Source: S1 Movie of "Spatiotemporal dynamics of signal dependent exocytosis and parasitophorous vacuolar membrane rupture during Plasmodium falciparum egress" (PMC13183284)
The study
The authors make P. falciparum lines carrying fluorescent reporters and film live late-stage parasites (schizonts) inside human red blood cells, to study secretion from egress-specific vesicles (exonemes), the membrane of the parasitophorous vacuole (PVM) and parasite exit.

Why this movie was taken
It is the inhibitor condition of a comparison with and without compound 1 (C1), which inhibits Protein Kinase G. Synchronized PfEXP2-mRuby3/PMX-SEP schizonts were held in 1.5 µM C1 from 44 h post-invasion for 4 h, washed, returned to C1 and filmed. Left: transmitted light (DIC). Right: merged fluorescence. Magenta is EXP2-mRuby3, marking the PVM. Gray/white is the exoneme protease plasmepsin X fused to SEP, a pH-sensitive GFP that is dark in acidic compartments (below about pH 6) and fluorescent at neutral pH. Widefield imaging, one frame every 30 s; the printed clock runs from 00m00s to 29m30s. Scale bar 5 µm.

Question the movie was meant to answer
With C1 present, what happens over 30 min to the SEP signal, the shape and continuity of the PVM, and the parasites in their red blood cells?

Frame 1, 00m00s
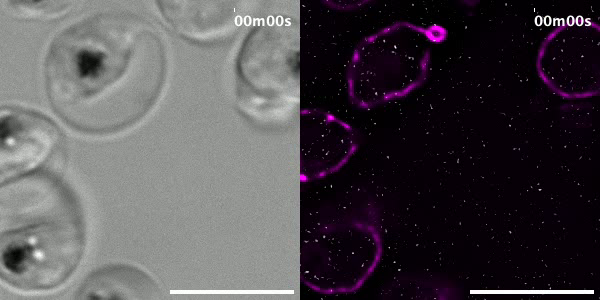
Each red blood cell here holds a late-stage *P. falciparum* schizont inside two barriers: the parasitophorous vacuole membrane (PVM), and around it the host cytosol and red cell membrane. Other work shows that cGMP-activated Protein Kinase G is needed to discharge exonemes and for egress (PMC3649973). The protease SUB1, matured by plasmepsin X, then reaches the vacuole lumen and activates the effectors that help break down both membranes and free the merozoites. C1 blocks the kinase, so the movie asks how far the schizonts can proceed without that trigger. If exonemes emptied into the vacuole lumen, PMX-SEP should meet neutral pH and brighten.

At the start, the schizonts are still enclosed. EXP2 outlines largely continuous PVMs, but unevenly, in beads and patches. In the most completely visible cell the vacuole is angular, with a bright loop at one corner, probably a PVM extension into the host cytosol. That cell's smooth outer membrane still encloses a broad zone of host cytoplasm, and the compact dark haemozoin sits inside the vacuole. PMX-SEP-channel signal is only faint specks. They also cover the empty medium, so many are camera noise, but inside this vacuole they are two to three times as dense, so a little PMX-SEP or autofluorescence is probably present already. This fits most PMX being held in acidic exonemes, although darkness alone cannot show how much PMX-SEP is present.

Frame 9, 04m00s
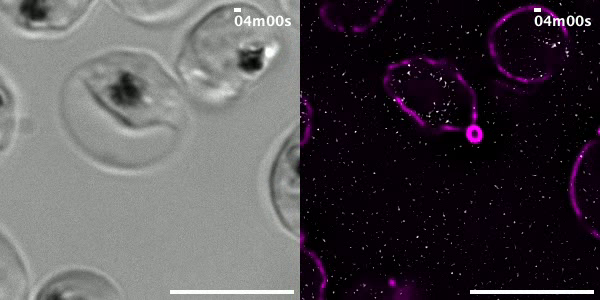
The schizonts remain held before egress: over four minutes, no vacuole opens, no red cell lyses and no merozoite escapes. The central infected cell drifts and rolls, so its vacuole briefly seems to fill most of a lens-shaped cell near 2 min, then again sits to one side of a broad zone of host cytoplasm. That reversal argues for changing orientation or focus rather than vacuole swelling.

EXP2 still traces an angular PVM in this cell. Its attached loop alternates between an open ring and a blurred spot, as a small hollow PVM extension would when turned or defocused. The neighbouring schizont's PVM was already round at the start. In other work, schizonts held with another Protein Kinase G inhibitor can stop with a rounded vacuole (PMC11731718), so roundness does not show that the kinase-dependent steps of egress have begun here.

In the central cell, PMX-SEP-channel specks stay two to four times as dense as in the medium and ring the haemozoin, most clearly at 01m30s, so weak signal (some PMX-SEP or autofluorescence) is probably real. It falls back by 04m00s; in the round neighbour specks rise only in the last minute. Neither is a sustained rise, so there is no evidence of exoneme discharge, as expected with Protein Kinase G blocked.

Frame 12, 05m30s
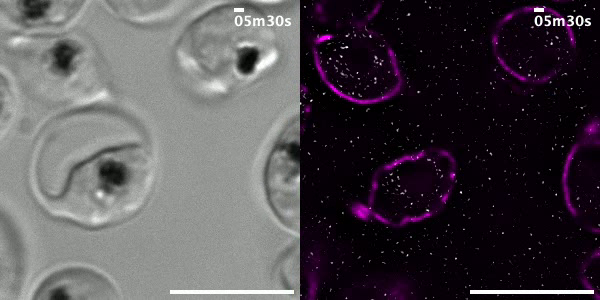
The schizonts are still arrested before egress, and the central infected cell mainly turns as a unit. Over 90 s its vacuole, haemozoin and broad zone of host cytoplasm rotate together, while the EXP2-rich loop stays at the same vacuole corner. The vacuole is therefore held in place within an intact host cell, not tumbling freely or rounding up. This supports a PVM extension physically attached to the vacuole, and its blurring at the end is probably another tilt or focus change.

Another infected cell drifts in beside it by 05m30s. EXP2 marks its lower PVM strongly but its upper side weakly; without an earlier view of this cell, that could be uneven EXP2 or focus rather than rupture. Its PMX-SEP-channel specks are dense inside the vacuole, but it arrived that way, so they do not show new exoneme discharge. The specks in the cells followed throughout fluctuate without a sustained rise, and the neighbour's round PVM is unchanged.

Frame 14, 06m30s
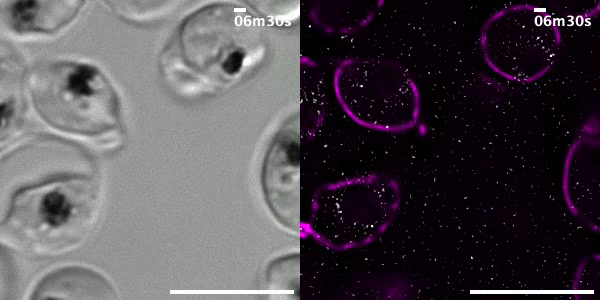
The schizonts still have not begun egress, and the cell that drifted in now gives a clearer test of vacuole integrity. Its PVM looks angular at 06m00s and oval 30 s later, while EXP2 stays weak along the side nearest the haemozoin. DIC shows a smooth boundary there, with the haemozoin and parasite mass still enclosed. The weak stretch is therefore more likely uneven EXP2 or a tilted membrane than an open vacuole, although EXP2 alone cannot exclude a small break. At 06m00s EXP2 concentrates at two opposite corners of this vacuole, as a short bright rod and a spot; 30 s later the rod is out of view and the spot lies just off its corner, beside a narrow pocket of host cytoplasm. Both are probably PVM extensions; the central cell keeps its own at the same corner as it drifts.

PMX-SEP-channel specks form a ring around the haemozoin in the incoming cell, about six times as dense as in the medium at 06m00s, then fall by more than half within 30 s as the cell turns. This supports some weak signal from the parasites surrounding it (PMX-SEP or autofluorescence), but without a sustained rise it does not indicate exoneme discharge.

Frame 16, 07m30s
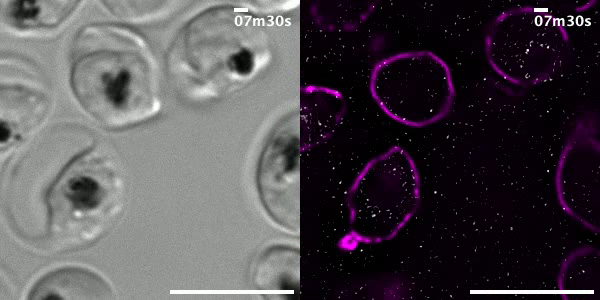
The schizonts remain arrested before egress, and the cell that drifted in now shows that its vacuole is closed, at least in this plane. As its host cell rolls, the side where EXP2 looked weak fills in, until EXP2 traces an almost unbroken PVM at 07m30s. The weak stretch was therefore mostly tilt or focus rather than a lasting tear. Its rounder outline appears as the cell rolls, with host cytoplasm still between vacuole and red cell membrane, so it is not good evidence of pre-egress rounding. At 07m00s a bright EXP2 spot lies clear of the vacuole at the corner where the rod was, and only a blur remains there 30 s later, as expected of an extension passing through focus.

The central cell's loop is again a hollow ring at 07m00s, still at its vacuole corner. EXP2 dims beside the haemozoin in the round neighbour, probably from focus, as its contents stay in place. PMX-SEP-channel specks inside the rolled cell thin to the level of the medium, the opposite of exoneme discharge. The earlier signal in this cell therefore probably depended on which part of the schizont was in focus.

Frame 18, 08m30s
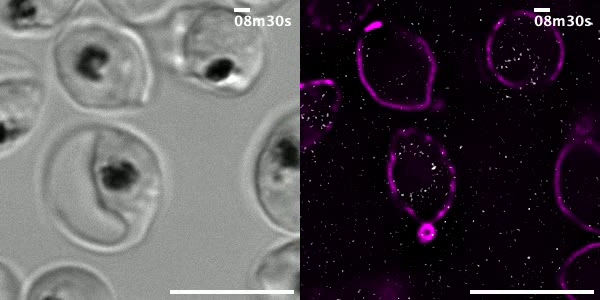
The schizonts are still arrested, and the incoming cell now shows how its two EXP2-rich PVM extensions join the vacuole. As its host cell rolls, which the changing haemozoin silhouette shows, the smooth oval PVM becomes pointed at opposite ends. At 08m00s a thin stalk joins one EXP2 spot to the vacuole and another caps the far corner, so both are attached rather than free bodies. The return to an angular outline also confirms that the earlier roundness was orientation. EXP2 fades beside one extension at 08m30s, but the parasite mass and haemozoin stay enclosed, so tilt is likelier than rupture.

The central cell's extension is a clear hollow ring at the vacuole's tapered tip, where DIC shows the vacuole boundary curving into a lobe within the intact host cell. Its PVM looks more beaded than at 07m30s, about as beaded as at the start, which focus could explain. As the round neighbour turns, its EXP2 outline becomes more complete, supporting the focus reading. PMX-SEP-channel specks around the central haemozoin brighten only within their usual flicker, giving no evidence of exoneme discharge.

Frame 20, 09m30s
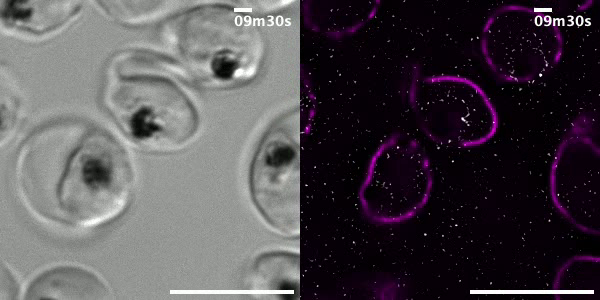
The schizonts remain arrested, and the two central cells turn enough to expose different faces of their vacuoles. As the incoming cell rolls, a pocket of host cytoplasm comes into view beside its vacuole, so the red cell has not lysed or collapsed onto the parasites. EXP2 traces an almost closed PVM at 09m00s, then fades along the haemozoin side 30 s later. DIC still shows a smooth edge there with the parasite mass enclosed, and this side dimmed and refilled earlier, so tilt or focus remains likelier than rupture. Its PVM extension now looks like a longer, fainter strand, probably seen from the side.

The central cell's extension blurs and then drops out of view as the cell turns, most likely by leaving the focal plane; pinching off cannot be excluded. Its beaded EXP2 outline becomes smoother, which weakens any reading of PVM fragmentation.

PMX-SEP-channel specks increase in the incoming vacuole, with a short bright streak beside the haemozoin, but thin out in the central one. One frame in a turning cell is not evidence of exoneme discharge.

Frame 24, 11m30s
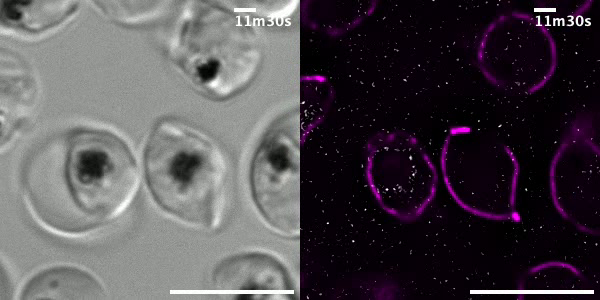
The schizonts remain arrested, and the incoming cell gives the clearest evidence yet of an intact vacuole. As its host cell rolls, EXP2 traces an essentially closed PVM at 10m30s, with extensions at opposite corners. By 11m30s these appear as a bright short rod and a spot, probably seen edge-on, and EXP2 drops out between the rod and the far side. The haemozoin and parasite mass stay enclosed, so tilt again fits better than rupture. The host-cytoplasm pocket disappears over the same roll, probably beneath or above the vacuole; nothing suggests lysis.

In the central cell, a blurred EXP2 extension is visible at a vacuole corner from 10m00s to 11m00s, then fades. If it is the earlier loop, this argues against pinching off.

PMX-SEP-channel specks there stay two to five times as dense as in the medium, ringing the haemozoin, while those in the incoming and round neighbours sink to about the medium level. The central level swings from frame to frame as the cell turns and remains in the same range as in the first minutes: weak PMX-SEP or autofluorescence moving through focus, not clear exoneme discharge.

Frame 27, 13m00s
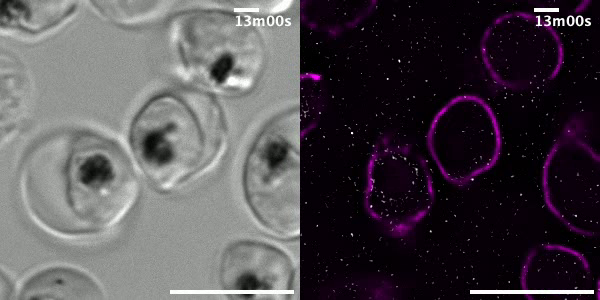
The schizonts remain arrested, and the incoming cell shows again that its vacuole is closed inside an intact red cell. As it rolls against the round neighbour, the EXP2 gap seen at 11m30s mostly fills by 12m00s, and by 13m00s EXP2 traces a smooth, unbroken PVM in this plane. The host-cytoplasm crescent also reopens between vacuole and red cell membrane, confirming that it had been hidden by orientation rather than lost through lysis. Both PVM extensions are still visible at 12m30s but absent 30 s later, most likely because they have left the focal plane.

In the central cell, PMX-SEP-channel specks stay three to four times as dense as in the medium for three more frames, spread around the haemozoin and inside the EXP2 outline, as in its earlier views. Flicker alone is therefore an unlikely explanation: this schizont probably has weak real signal, either some PMX-SEP at higher pH or autofluorescence. Without a sharp, sustained rise, it does not establish exoneme discharge. Its EXP2 remains patchy, with a blurred accumulation at the lower pole, but DIC still shows enclosed parasites and host cytoplasm, so uneven EXP2 or tilt remains likelier than PVM breakdown.

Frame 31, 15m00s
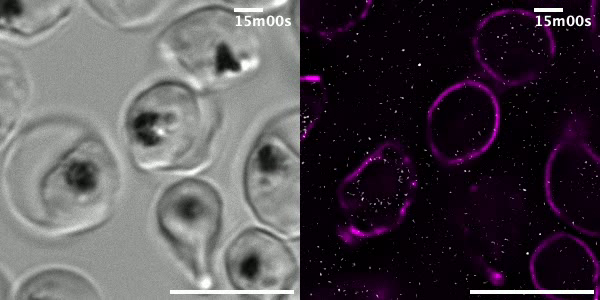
The schizonts remain arrested before egress, and the returning PVM extensions show that the vacuoles have kept their shape. In the incoming cell, the smooth vacuole outline at 13m00s tapers 30 s later to a pole bearing a short EXP2-rich rod, which fades, faintly reappears at 14m30s and fades again. The rod was therefore out of focus rather than lost, while EXP2 stays almost continuous and the host-cytoplasm crescent persists.

The central vacuole draws out into a curved lobe against its red cell membrane at 13m30s, capped by an EXP2-rich bulb. As the cell turns, EXP2 looks beaded, then more continuous along the lower side, so lasting PVM fragmentation remains unlikely. Its weak PMX-SEP-channel specks persist around the haemozoin without a sustained rise, giving no clear sign of exoneme discharge.

A teardrop-shaped cell settles into focus by 15m00s. Its dark centre and EXP2-positive tail tip suggest an infected cell, probably with its vacuole out of focus; it drifted in and was not released by a neighbour.

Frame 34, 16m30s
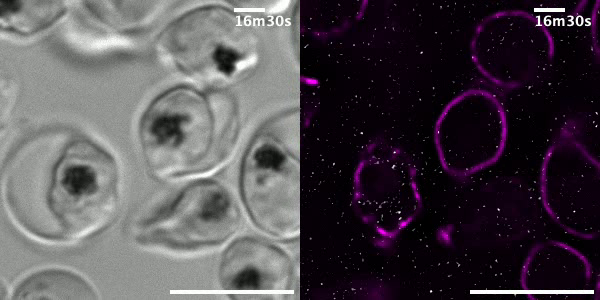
The schizonts remain arrested before egress, and the teardrop-shaped cell proves to be a deformed infected red cell. As it rolls, compact haemozoin comes into focus at the broad end, while the EXP2 accumulation stays at the tapered tip and swings round with it. A PVM extension probably reaches into this tail. The host membrane looks ridged and folded, but most of its PVM gives only a diffuse EXP2 haze, so its integrity cannot be judged.

In the incoming cell, EXP2 still traces a closed PVM that tapers at one pole, and the host cytoplasm remains. The central cell's EXP2 is beaded here as it has been in most orientations since the start, more so than in the round neighbour and much more than in the incoming cell, so focus alone is an unlikely explanation: EXP2 is probably patchily distributed there. The sharp vacuole edge in DIC, facing intact host cytoplasm, argues against breakdown. PMX-SEP-channel specks there brighten beside the haemozoin at 15m30s, then spread and thin by 16m30s; this is not sustained exoneme discharge.

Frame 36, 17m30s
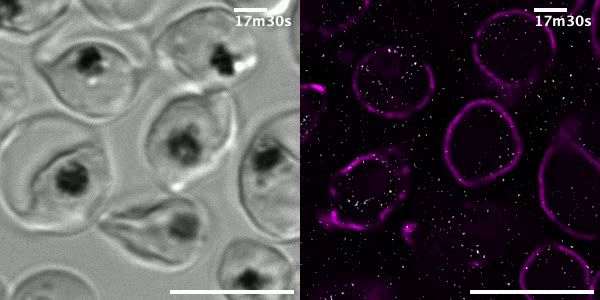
The schizonts remain arrested before egress, and the central cell's turn shows that its EXP2-rich lower pole is a fixed vacuole feature. As the cell rotates, this accumulation swings toward the broad host cytoplasm, where DIC shows the vacuole drawn out into a curved lobe. It is therefore probably the PVM extension seen earlier, with EXP2 concentrated there. EXP2 becomes more continuous along the adjoining side but stays beaded elsewhere, supporting patchy distribution plus tilt over progressive breakdown.

The teardrop cell's tail spot opens into a small hook at 17m00s, then compacts again, strengthening the case for a folded PVM extension. The incoming cell keeps a closed PVM throughout its roll.

Another infected cell comes into view already enclosed, its host membrane drawn into folds at both ends. EXP2 is missing from part of its haemozoin side, but DIC shows a smooth edge there, so rupture is unlikely. Its PMX-SEP-channel specks are near the level of the medium at 17m00s and about twice that at 17m30s, as the cell comes into focus; this cannot show exoneme discharge.

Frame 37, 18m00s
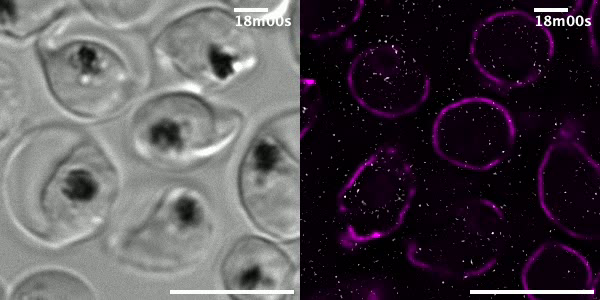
The schizonts remain arrested before egress, but the teardrop cell now shows a different face. In 30 s its narrow folded tail gives way to a broad body, while the haemozoin stays compact and comes into sharper focus. No merozoites scatter, so a roll is more likely than swelling or lysis, though one interval cannot exclude some unfolding of the host cell.

EXP2, previously a diffuse haze there, now traces a long PVM arc from the former tail along the lower margin, plus a short arc beside the haemozoin. This revises my earlier reading: the tail hook may have been the edge of the vacuole itself, not a separate extension. EXP2 is missing along the opposite side, but DIC shows a dark, straight boundary there, so tilt is likelier than rupture.

The incoming cell keeps a closed PVM as it turns, with host cytoplasm reaching into a pointed fold. The central cell keeps its EXP2-rich pole. PMX-SEP-channel specks show no sustained rise.

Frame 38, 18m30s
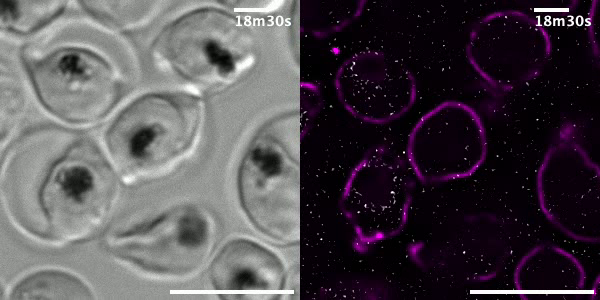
The schizonts remain arrested before egress, and the teardrop cell's return to a narrow, folded tail shows that its broad shape 30 s ago was mainly a roll. Swelling or lysis would be unlikely to reverse like this. Its long EXP2 arc disappears as the haemozoin blurs, leaving a wedge at the tail tip and a short arc opposite, so most of its PVM has probably left focus rather than broken down.

As the incoming cell turns, its vacuole tapers to one corner, but EXP2 still traces a closed PVM and host cytoplasm still fills a pocket beside it. In the folded cell beside it, an EXP2 spot sharpens at the pointed end of the host cell, clear of the vacuole, probably another PVM extension.

The central cell's EXP2 stays as beaded as before, and its vacuole edge and host cytoplasm persist. PMX-SEP-channel specks gather beside its haemozoin and in the folded cell, to about four times the density of the medium in both, but one frame does not establish exoneme discharge.

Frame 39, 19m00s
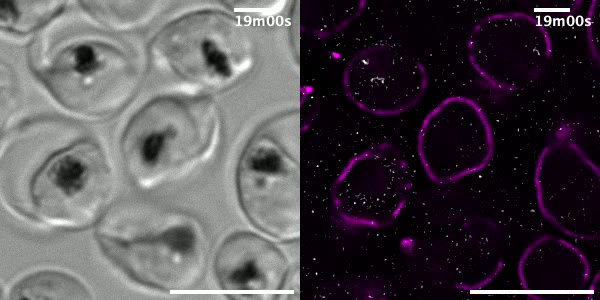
The schizonts remain arrested before egress. The teardrop cell broadens again, its second wide view within a minute, which further supports rolling over swelling or lysis. A dark crease now runs from its tail tip toward the haemozoin, so the host membrane is probably folded along its length and looks narrow only from some angles. EXP2 is compact at the tail tip and forms an arc at the opposite end, leaving most of this PVM unassessable.

The incoming cell keeps a closed PVM as it turns. In the central cell, the EXP2-rich lower bulb fades while the rest of the outline fills in and becomes rounder. Host cytoplasm still surrounds the vacuole, so tilt fits better than fragmentation or pre-egress rounding.

In the folded cell, PMX-SEP-channel specks condense into a short curved streak and a spot just outside the haemozoin, which itself stays dark. This is probably a local pocket of PMX-SEP or autofluorescence. Being punctate does not rule out discharge: in the study's movie without C1 (S2 Movie), PMX-SEP also appears as puncta around the haemozoin, but they fill the whole parasite mass and persist for minutes. One streak in one cell falls far short of that. The EXP2 gap on its upper side coincides with rolling, and the parasite mass stays enclosed.

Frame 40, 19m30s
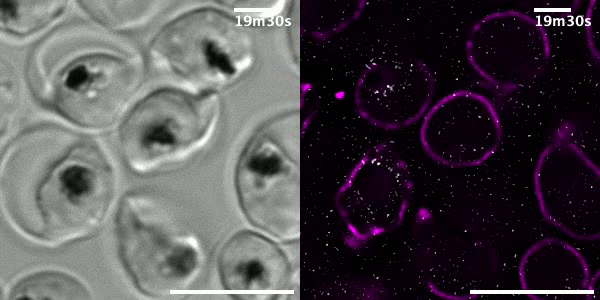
The schizonts remain arrested before egress, and another turn shows the central cell's EXP2-rich lower pole again. The accumulation that faded at 19m00s returns as a bright patch at the tapered end of the vacuole, so the brief rounding was tilt. The adjoining PVM looks beaded again, but DIC shows a wavy, sharp vacuole edge facing a broad zone of host cytoplasm, which argues against breakdown.

The incoming cell's haemozoin changes silhouette as EXP2 traces a rounder, closed PVM, while the teardrop cell narrows again with EXP2 still at its tail tip. In the folded cell, a host-cytoplasm crescent comes into view beside the vacuole and the EXP2 gap largely fills, supporting rolling over rupture.

Its PMX-SEP-channel streak becomes a looser clump, still beside the haemozoin after the turn. Signal has now sat there for several frames, so it is probably a real local source rather than noise, though too confined to suggest general exoneme discharge. In the central cell, brighter specks line the upper inner side of the PVM. That placement would suit PMX-SEP reaching the vacuole lumen, but its overall signal is no higher than before, and one frame in a turning cell does not establish exoneme discharge.

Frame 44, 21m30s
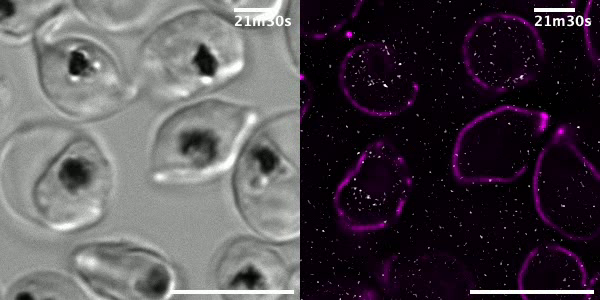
The schizonts remain arrested before egress, and rolling exposes more of their PVM extensions. In the incoming cell, a hollow EXP2 ring appears just beyond one vacuole corner at 20m00s, becomes a spot, then a bright rod as the host cell turns into a sharply pointed lens. The PVM shifts from round to angular along with it. EXP2 is missing next to the rod by 21m30s, but DIC still shows the haemozoin and parasites enclosed, so tilt is likelier than rupture.

The teardrop cell also shows a hollow EXP2 ring at its tail tip before tipping into a capsule shape. This revives the PVM-extension reading I doubted at 18m00s. In the folded cell, the host-cytoplasm crescent disappears and returns within a minute, which fits rolling, not lysis.

The central cell's EXP2 becomes more continuous, arguing against progressive fragmentation. Its PMX-SEP-channel specks do not keep their position along the PVM, and those in the folded cell thin, then cluster near the haemozoin again, so neither shows sustained exoneme discharge.

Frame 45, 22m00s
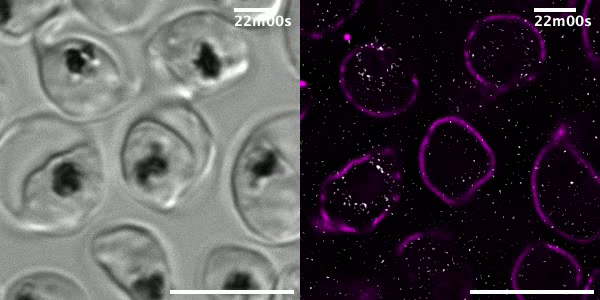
The schizonts remain arrested before egress, and the incoming cell's roll settles its latest EXP2 gap. In 30 s its pointed lens shape gives way to a rounder view, and EXP2 traces an unbroken PVM in this plane where it was missing beside the rod. A host-cytoplasm crescent reappears outside the sharp vacuole edge, so the gap was tilt rather than rupture, and the rod-like PVM extension has probably left focus.

In the central cell, the EXP2-rich lower pole returns as DIC shows the vacuole drawn into a lobe within the host cytoplasm. EXP2 is patchy on the opposite side, but haemozoin and parasites stay enclosed. The teardrop cell broadens from its capsule view, bringing only a short EXP2 arc into focus.

PMX-SEP-channel specks become more prominent around the central cell's haemozoin and along the folded cell's persistent EXP2 gap. The folded cell barely turns, so rolling explains its gain less well, but one frame still cannot establish exoneme discharge.

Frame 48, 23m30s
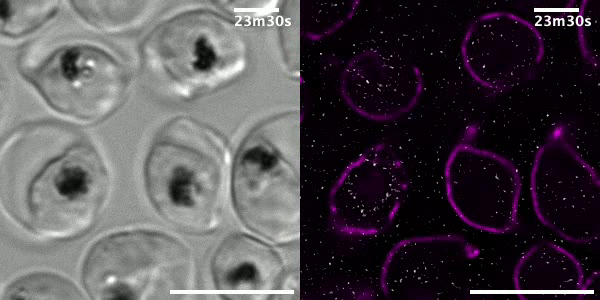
The schizonts remain arrested before egress, and the incoming cell gives the clearest view yet of a PVM extension. As it rolls, a blunt EXP2-positive stalk appears at one vacuole corner by 22m30s, sharpens at 23m00s into a thumb-like projection with a hollow tip, then looks like a spot on a faint stalk. DIC places it in the cap of host cytoplasm, inside the red cell membrane, while EXP2 around the vacuole stays closed. It is therefore an outpocketing of an intact vacuole, not a leak.

The teardrop cell rolls to a broad dome, where EXP2 now traces a long, continuous PVM arc ending in a knob. This supports both vacuole integrity, along the visible side, and the PVM-extension reading of its tail.

In the folded cell, PMX-SEP-channel specks thin at 22m30s, recover to nearly their 22m00s level at 23m00s and thin again, so they fluctuate rather than build up and give no sign of sustained exoneme discharge; its EXP2 gap persists, but DIC shows parasites still enclosed. The central cell's specks remain around the haemozoin without a sustained rise, and its beaded EXP2 still surrounds an unruptured-looking vacuole.

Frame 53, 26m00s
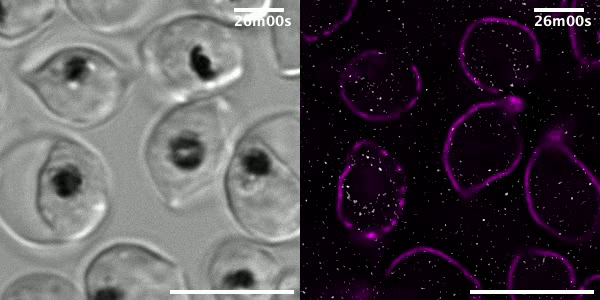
The schizonts remain arrested before egress, and the incoming cell again shows EXP2 accumulations at opposite ends of one vacuole: a bright rod and a detached-looking spot at 24m00s. As its host cell rolls, the thumb-like PVM extension returns at 24m30s, then becomes a hook and a spot, while EXP2 stays mostly closed around the vacuole, dimming on one side by 26m00s. By 26m00s that spot touches the round neighbour's PVM in projection, but each vacuole still lies inside its own red cell.

The round neighbour's EXP2 gap on its lower side stays much the same, still facing the haemozoin, where it has lain through most of the movie. DIC shows parasites and haemozoin enclosed, so membrane lying out of focus, or fluorescence absorbed by the dense pigment, is likelier than rupture. In the folded cell, an EXP2 spot appears at the pointed host tip at 24m30s and 25m30s, supporting an EXP2-positive structure anchored there and moving through focus.

PMX-SEP-channel specks there fluctuate, with their highest level at 24m30s, and are thinner by 26m00s. Those in the central cell are highest at 24m30s and 25m30s and persist around the haemozoin, suggesting weak real signal but no sustained exoneme discharge. Its beaded EXP2 still encloses a sharp-edged vacuole.

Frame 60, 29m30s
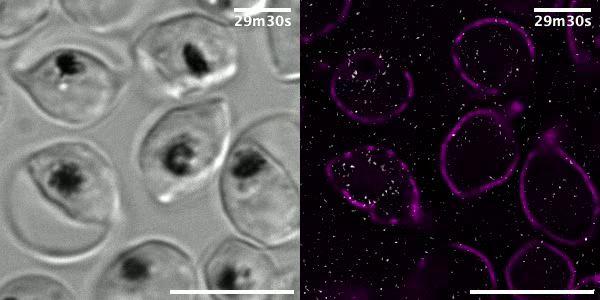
The schizonts end the 30 min still arrested before egress: none of the cells followed shows vacuole opening, red cell lysis or merozoite release. With Protein Kinase G blocked, the trigger for exoneme discharge is probably missing, though this movie alone cannot show that C1 is the cause.

As the incoming cell rolls, its PVM extension changes from a corner knob to a detached-looking spot, a hollow ring at 29m00s and a spot again. EXP2 dims beside it at 26m30s and again at 29m00s, refilling each time to an almost closed PVM, so the extension is a lasting, hollow feature of an intact vacuole. The round neighbour keeps its EXP2 gap beside the haemozoin almost unchanged, with its parasites enclosed; a gap that neither widens nor loses the rest of its EXP2 is unlike a ruptured PVM.

The central cell turns early, swinging its EXP2-rich pole round, then holds steady. Its EXP2 stays beaded, yet DIC shows a sharp vacuole edge facing intact host cytoplasm. PMX-SEP-channel specks there and near the folded cell's haemozoin reach the top of their usual range in the last two frames, about four to five times the medium. The movie ends too soon to show whether that lasts, so weak PMX-SEP or autofluorescence in focus remains likelier than exoneme discharge.

